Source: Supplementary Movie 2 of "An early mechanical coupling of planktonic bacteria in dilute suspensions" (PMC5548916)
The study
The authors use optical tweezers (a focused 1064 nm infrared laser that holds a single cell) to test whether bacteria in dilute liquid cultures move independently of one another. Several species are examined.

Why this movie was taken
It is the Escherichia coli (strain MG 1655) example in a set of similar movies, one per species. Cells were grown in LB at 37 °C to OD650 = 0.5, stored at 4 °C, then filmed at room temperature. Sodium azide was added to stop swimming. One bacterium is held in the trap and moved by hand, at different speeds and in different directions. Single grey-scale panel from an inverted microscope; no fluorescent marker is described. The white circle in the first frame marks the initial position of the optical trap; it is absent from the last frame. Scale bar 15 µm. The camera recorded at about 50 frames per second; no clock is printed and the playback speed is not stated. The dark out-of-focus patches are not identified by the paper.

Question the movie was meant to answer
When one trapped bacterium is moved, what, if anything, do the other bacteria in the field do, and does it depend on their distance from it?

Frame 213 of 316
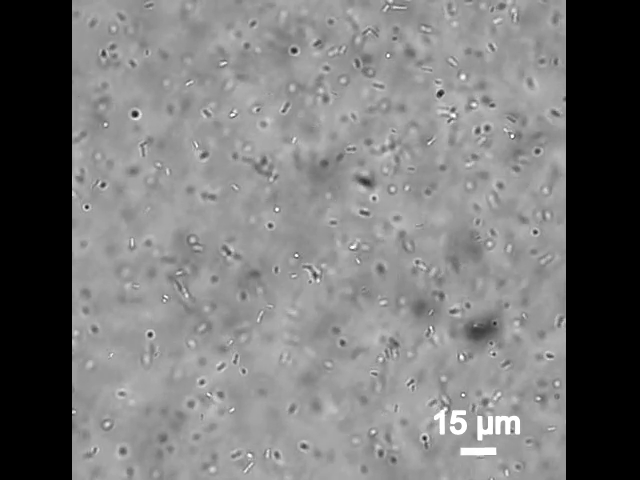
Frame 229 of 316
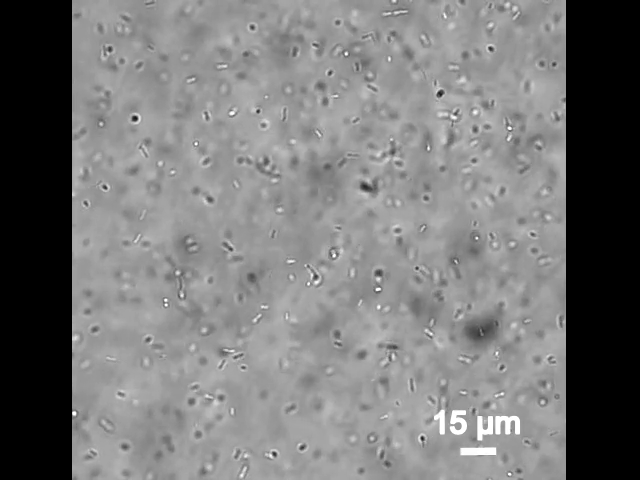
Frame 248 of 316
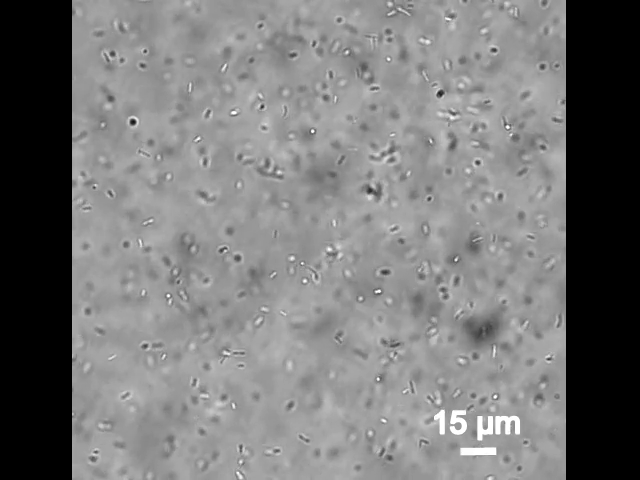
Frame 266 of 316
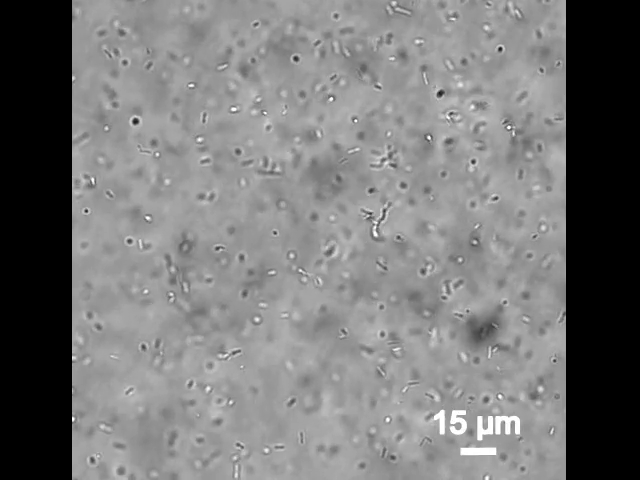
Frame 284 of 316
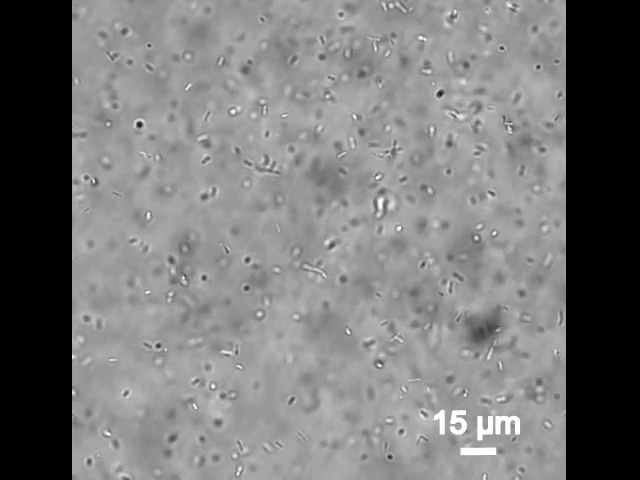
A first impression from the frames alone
A load of only one or two cells moves a neighbour 8–9 µm per stroke, perhaps more than water drag allows. Seen in frames: the new load looks small and two-lobed, yet a rod about 7 µm aside goes about 9 µm out and 8 µm back during strokes of about 57 µm. Inference: a point-force estimate in unbounded water needs an effective drag radius of roughly 1.6 µm for this, while one or two E. coli rods should be nearer 1 µm. My note 11 called water sufficient; the margin looks less comfortable on this check. Unseen attached cells, flagella or a polymer coat that enlarges the load, or links to the neighbour, could supply the excess. This is one well-placed rod and its depth is unknown.

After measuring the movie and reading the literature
One rod outruns an otherwise water-like flow field
In one E. coli movie a single rod moved 8.5–9.8 µm in each of three strokes of a tweezer-held load, about 3 µm more than a simple water-flow model fitted to the 479–485 features tracked per stroke, whereas none of the 43 other nearby measurements needed so large a load; why this one rod moved further was not tested.

What cannot be settled comes first. Whether one rod moved more than water allows needs the load's drag measured separately, the rod's depth, and a bead of equal drag or stained or flagella-less cells. None is available, so the cause is untested.

The movement is real. The rod, about 6–7 µm beside the path, moved 9.8, 8.5 and 9.1 µm in three strokes of about 61 µm. In quiet stretches no feature within 12 µm moved more than about 2.3 µm.

To ask whether this is general I fitted one number, the load's drag radius in unbounded water, to all tracked features. It came out at 1.48, 1.05 and 1.34 µm from 479–485 features per stroke. The rod needs 2.2, 1.9 and 2.0 µm and exceeds the fit by about 3 µm in 3 of 3 strokes. Of 43 other measurements 3–14 µm aside, 12 exceed the fit, 2 equal it, 29 fall below, and none needs 1.9 µm. Among the 18 sharper ones, 9 exceed it, needing at most 1.6 µm. So the first reader was right that this rod moves too far for a small load, and wrong if it is taken as typical.

Neighbours reverse within a frame of the load, and bands of neighbours do not spring back when it stops. That argues against elastic coupling of the field, not against a purely viscous polymer, because viscosity cancels.

Several results cut against a simple water account. The fit has a correlation of only about 0.7. Up and down strokes give different radii. Near features in up and horizontal strokes move less than predicted, and some farther ones more. After frame 303 cells near the trap drift 2 µm toward it without explanation. In the B. subtilis movie the response falls off much faster than the model. No other movie tested the exact claim: 0 of 5.

A radius of 1.1–1.5 µm suits roughly one to three rods by textbook drag (inference). Cells hidden along the beam are plausible: a clump is dragged later and the S. aureus load is visibly a stack.

The source paper shows the follower effect, credits a polymer network, says reach grows with several trapped cells, and answers a reviewer who raised hydrodynamics. I saw only Fig. 2 as an image; the hydrodynamic control figures were read as captions. What remains new is small: a field fit for one movie and one rod with a repeated, unexplained excess.

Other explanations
(1) A tether of flagella, DNA or polymer from this rod to the load or nearby material: about 0.07. For: excess in 3 of 3 strokes. Against: the rod leaves and returns with both stroke directions like its neighbours, and 0 of 43 other nearby measurements need so large a radius; the recoil test was made on bands of neighbours after frame 297, not on this rod. Cause untested.
(2) A load enlarged by unseen cells or a coat: likely contributes to the whole field (about 0.4), since up strokes already give about 1.3–1.5 µm, but it cannot alone explain this rod because the same load moved the other features less. A clump is dragged at about frames 255–268 with fitted a 1.8–2.2 µm, and the S. aureus load is a visible stack.
(3) Rod-specific geometry near the stroke's turning point, orientation or local flow: about 0.4 as a contributor, not separable here.
(4) Elastic network over the field: about 0.07 for this movie; no recoil seen. Movie 1 departs from the water model and is unexplained, so this is not extended to B. subtilis.
(5) Stage movement or drift: rejected; cells beyond 70 µm move 0.0–0.3 µm per frame against up to 2.3 near the load, and dirt is fixed.
(6) Walls: walls at 20 µm or nearer fit worse, 100 µm fits as none; Methods give at least 80 µm.

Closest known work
Nearest, opened: PMC5548916 (source). Same movie, same follower effect and the hydrodynamic rival discussed. What is left as new: a displacement-field fit for this E. coli movie and one rod's excess over it; both small.
PMC5690466, opened at passages: drag of short bead chains and rods in Stokes flow; supports the size argument, has no neighbours.
PMC9966259, opened at passages (search words hit only its reference list): B. subtilis eDNA aggregation from the same field; no drag test in those passages.
PMC4201752 and PMC9440072: title and opening only; trapped B. subtilis pairs, and trap-driven strain in polymers.
Not found in 5 searches: a fitted displacement field around a dragged trapped E. coli.

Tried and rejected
Earlier wording that most near features need less than the fit in every stroke: withdrawn; in the down stroke 7 of 16 were above, 2 equal, 7 below, and among sharp features 9 of 18 were above.
Wall model at 5–100 µm: no gain.
Frames 215–223 fitted to the vertical path gave a=0.15; the load was not on that path, so only a rough negative control.
Frames 276–299 give 1.2–1.8 µm with a changed load; 284–291 overpredicts near features (1.8 observed, 5.4 model).
Drift toward the trap at frames 303–316 (-2.05±0.22 µm at 4–15 µm) is unexplained; it is opposite to recoil.
Automatic brightest-spot load tracking failed on several frames; paths came from the clean frames.
Movie 1 and 4 fits are approximate. Two scripts failed and were rerun.

